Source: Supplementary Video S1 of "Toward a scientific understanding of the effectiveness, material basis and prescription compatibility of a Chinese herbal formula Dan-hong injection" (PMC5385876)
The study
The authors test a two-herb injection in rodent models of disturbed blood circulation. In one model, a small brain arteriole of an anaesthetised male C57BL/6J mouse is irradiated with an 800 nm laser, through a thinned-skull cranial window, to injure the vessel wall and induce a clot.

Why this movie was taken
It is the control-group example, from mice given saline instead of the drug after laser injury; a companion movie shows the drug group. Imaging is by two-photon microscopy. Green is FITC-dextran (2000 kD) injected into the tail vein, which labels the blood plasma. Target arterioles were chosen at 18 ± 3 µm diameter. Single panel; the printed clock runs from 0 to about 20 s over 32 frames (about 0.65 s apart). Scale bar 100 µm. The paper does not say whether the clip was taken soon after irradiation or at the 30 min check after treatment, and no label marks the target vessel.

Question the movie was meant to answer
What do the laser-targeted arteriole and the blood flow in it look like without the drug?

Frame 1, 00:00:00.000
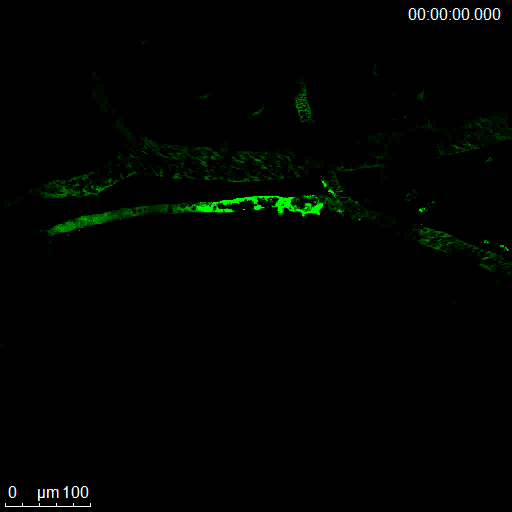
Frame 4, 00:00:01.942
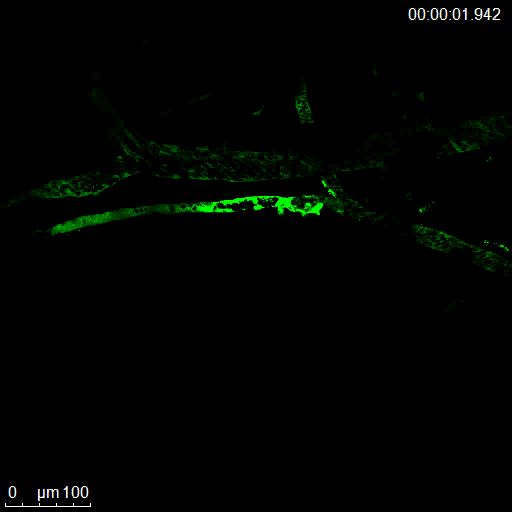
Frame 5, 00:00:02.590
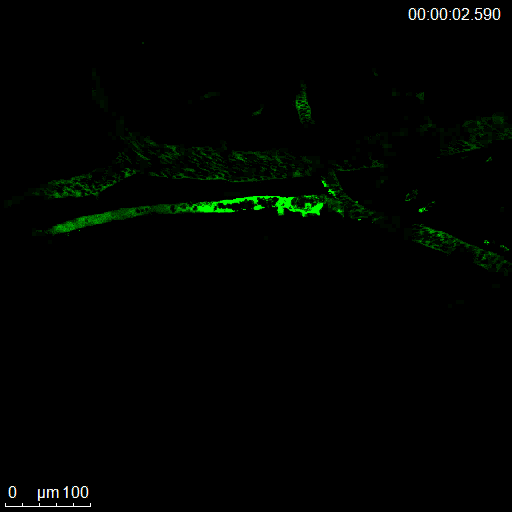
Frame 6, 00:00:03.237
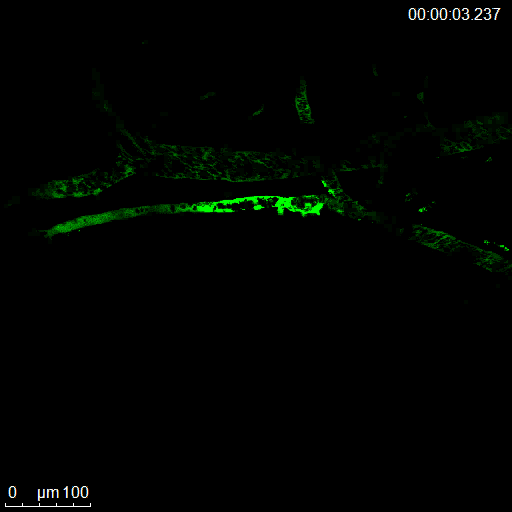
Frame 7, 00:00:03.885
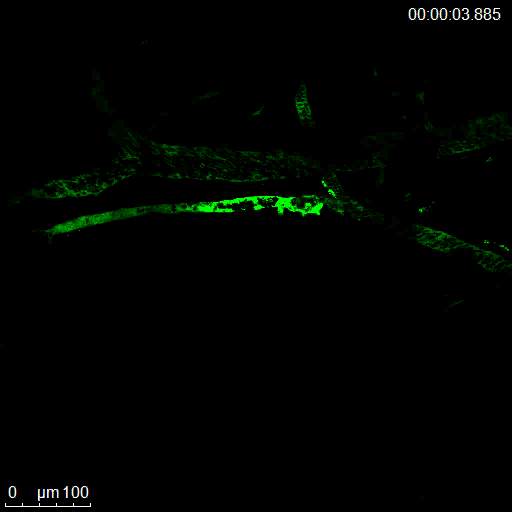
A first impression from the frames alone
The bright dextran border stays fixed although cells and plasma move into it. The border of the intensely labelled segment stays near the same place, while the cell at its edge advances about 8 µm. If the bright signal were freely dissolved dextran, inflow should displace or dilute the border by a similar distance. A fixed border therefore suggests dextran bound to clot or damaged wall, dextran retained by a filtering matrix, or laser-induced autofluorescence. This matters because a bright segment would not then mean perfusable plasma. The fixed border is seen; the explanations are inference.

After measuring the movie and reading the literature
Bright edge beside clot stays put, ambiguously
In one laser-clotted mouse brain arteriole, cells creep into a very bright segment whose edge is fixed along the vessel wall but unclear in mid-vessel, and equally fixed brightness patterns occur away from the clot, so the edge does not show that dye is bound to the clot.

First, what went against a fixed border. In mid-lumen, where the cells travel, a fixed brightness pattern predicts the late frames no better than a carried one (51% of 111 pixels closer to fixed; larger RMS error), and 7 of 29 overlapping contour measurements advance at least 5 µm. The far bright side is clipped in 20-50% of lit pixels. The tests that would settle binding (bleaching, spectra, pre-dye image, second dye, depth stack) cannot be run on this movie.

The supplement identifies the scene: thirty minutes after laser injury in an untreated mouse, with the lower vessel blocked and described as stagnated. It is not wholly still. Six dark cells were tracked creeping rightward: about 1.3 µm/s upstream, 0.3-0.4 µm/s at the bright edge, and no visible motion further in. The edge cell moves 8.1 µm, as first reported. Along the lower wall, clear of that cell, 6 of 6 contours hold within about 1.3 µm and 13 of 13 pixels fit a fixed pattern. Wall fluid is slowest, so this is a weak test. I therefore confirm the cell motion and a near-wall fixed edge, not one immobile border.

The step to bound or trapped dextran is not supported. Inside the core nothing visibly moves, so no inflow exists to displace the dye. Fixed patterns also occur without clot: upstream in the same vessel, early frames predict late ones with RMS 11 against 39 if carried (85% of 257 pixels); the streaming upper vessel keeps its profile; and in the one companion movie a bright step stays while blood streams through it. Why these patterns are fixed (tilt, shading) is inferred and untested.

One lead remains. Between two cells that close up, plasma brightens 1.4-1.6-fold and integrated signal is conserved (1.05), as if water left and dye stayed. The neighbouring column gains signal (1.35), so this is 1 of 2 columns in 1 vessel, and a place-fixed pattern predicts the brightening equally well. The unchanging ragged patches may be damaged wall, leaked dye or autofluorescence.

The paper analyses velocity; its only figure of this experiment, Fig. 2, shows bright segments and specks without measuring them. Bright wall fluorescence around a dark mass is already a stated mark of laser-made arteriolar clots (PMC9198651). What is left is a description of one vessel. I judge it an ordinary stalled arteriole with an ambiguous edge.

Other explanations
1) Water loss with retention of 2 MDa dextran (about 20%). For: 1 of 2 matched columns conserves dye (length 0.71, integrated signal 1.05); plasma there brightens 1.41-1.64x against 1.33 expected; apparent width grows 9 to 12 px while cell speed falls about 3x. Against: 1 of 2 columns does not (length 0.79, integrated signal 1.35); a fixed pattern predicts the brightening as well (1.49-1.57x, partly circular); plasma speed and depth were not measured. 2) Dextran bound to clot or wall, or laser-made autofluorescence (about 20%; more likely for the unchanging patches at x 278-322 and specks outside vessels). For: fixed near-wall edge, constant core. Against: cells move within the ramp, so it is at least partly fluid; near-wall fluid is slow anyway (no-slip), so the best row is the weakest test. No spectra, bleaching or pre-dye image: cannot be run here. 3) Freely carried dye with a front moving with the cells (about 10%). For: 7 of 29 contours advance at least 5 µm; mid-lumen RMS favours carriage. Against: near-wall pixels, and carriage predicts ramp brightness 28-64 grey levels too low. 4) Saturation alone: disfavoured for contours 60-180, which lie below clipping, but it does hide the far side.

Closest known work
Nearest: PMC9198651 (opened), two-photon laser thrombosis of mouse cortical arterioles with 70 kDa Texas Red-dextran; defined by dilatation, 'the emergence of bright fluorescence along the vessel wall, and a nonfluorescent mass'. Same: bright dextran-channel signal at the lasered wall with a dark mass. Differs: other dye, larger vessels, no cell-versus-border kinetics in the passages read. What is left as new is only the description, in one vessel, of slowing cells entering a bright ramp. PMC3681659 (opened): transport through fibrin depends on permeability and solute size; cites work in which the dense core limited entry of dextran- and albumin-coupled dyes. Same: sieving idea; differs: in vitro and model, limited entry rather than accumulation. PMC3197572 (opened): plasma bleeds about 25 times longer than red cells after laser rupture, suggesting a porous clot; differs: the vessel keeps flowing. PMC8929553 (opened): occlusion recognised by photobleaching of dye in stopped blood, the opposite brightness change. Ten searches (16, 17, 22-24, 28-30, 34, 35) gave no paper, by title or opening, on a fixed dextran border crossed by cells.

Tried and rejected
Single-threshold border on a width percentile jumped between cell gaps. Local-minimum tracking underestimated the second cell; the centroid tracker lost it on merging, so it was retracked over frames 1-26. The first saturation count used a box that missed the bright segment, redone in a check. The static-field prediction of a check was partly circular; a non-circular version supported it upstream and near the wall but not in the mid-lumen ramp, so my confidence was lowered. Brightness before versus after the edge cell agrees (212, 218) at only one usable column. Drift and repeated frames do not explain the finding; bleaching does not show in the bright regions, though clipping could mask it.

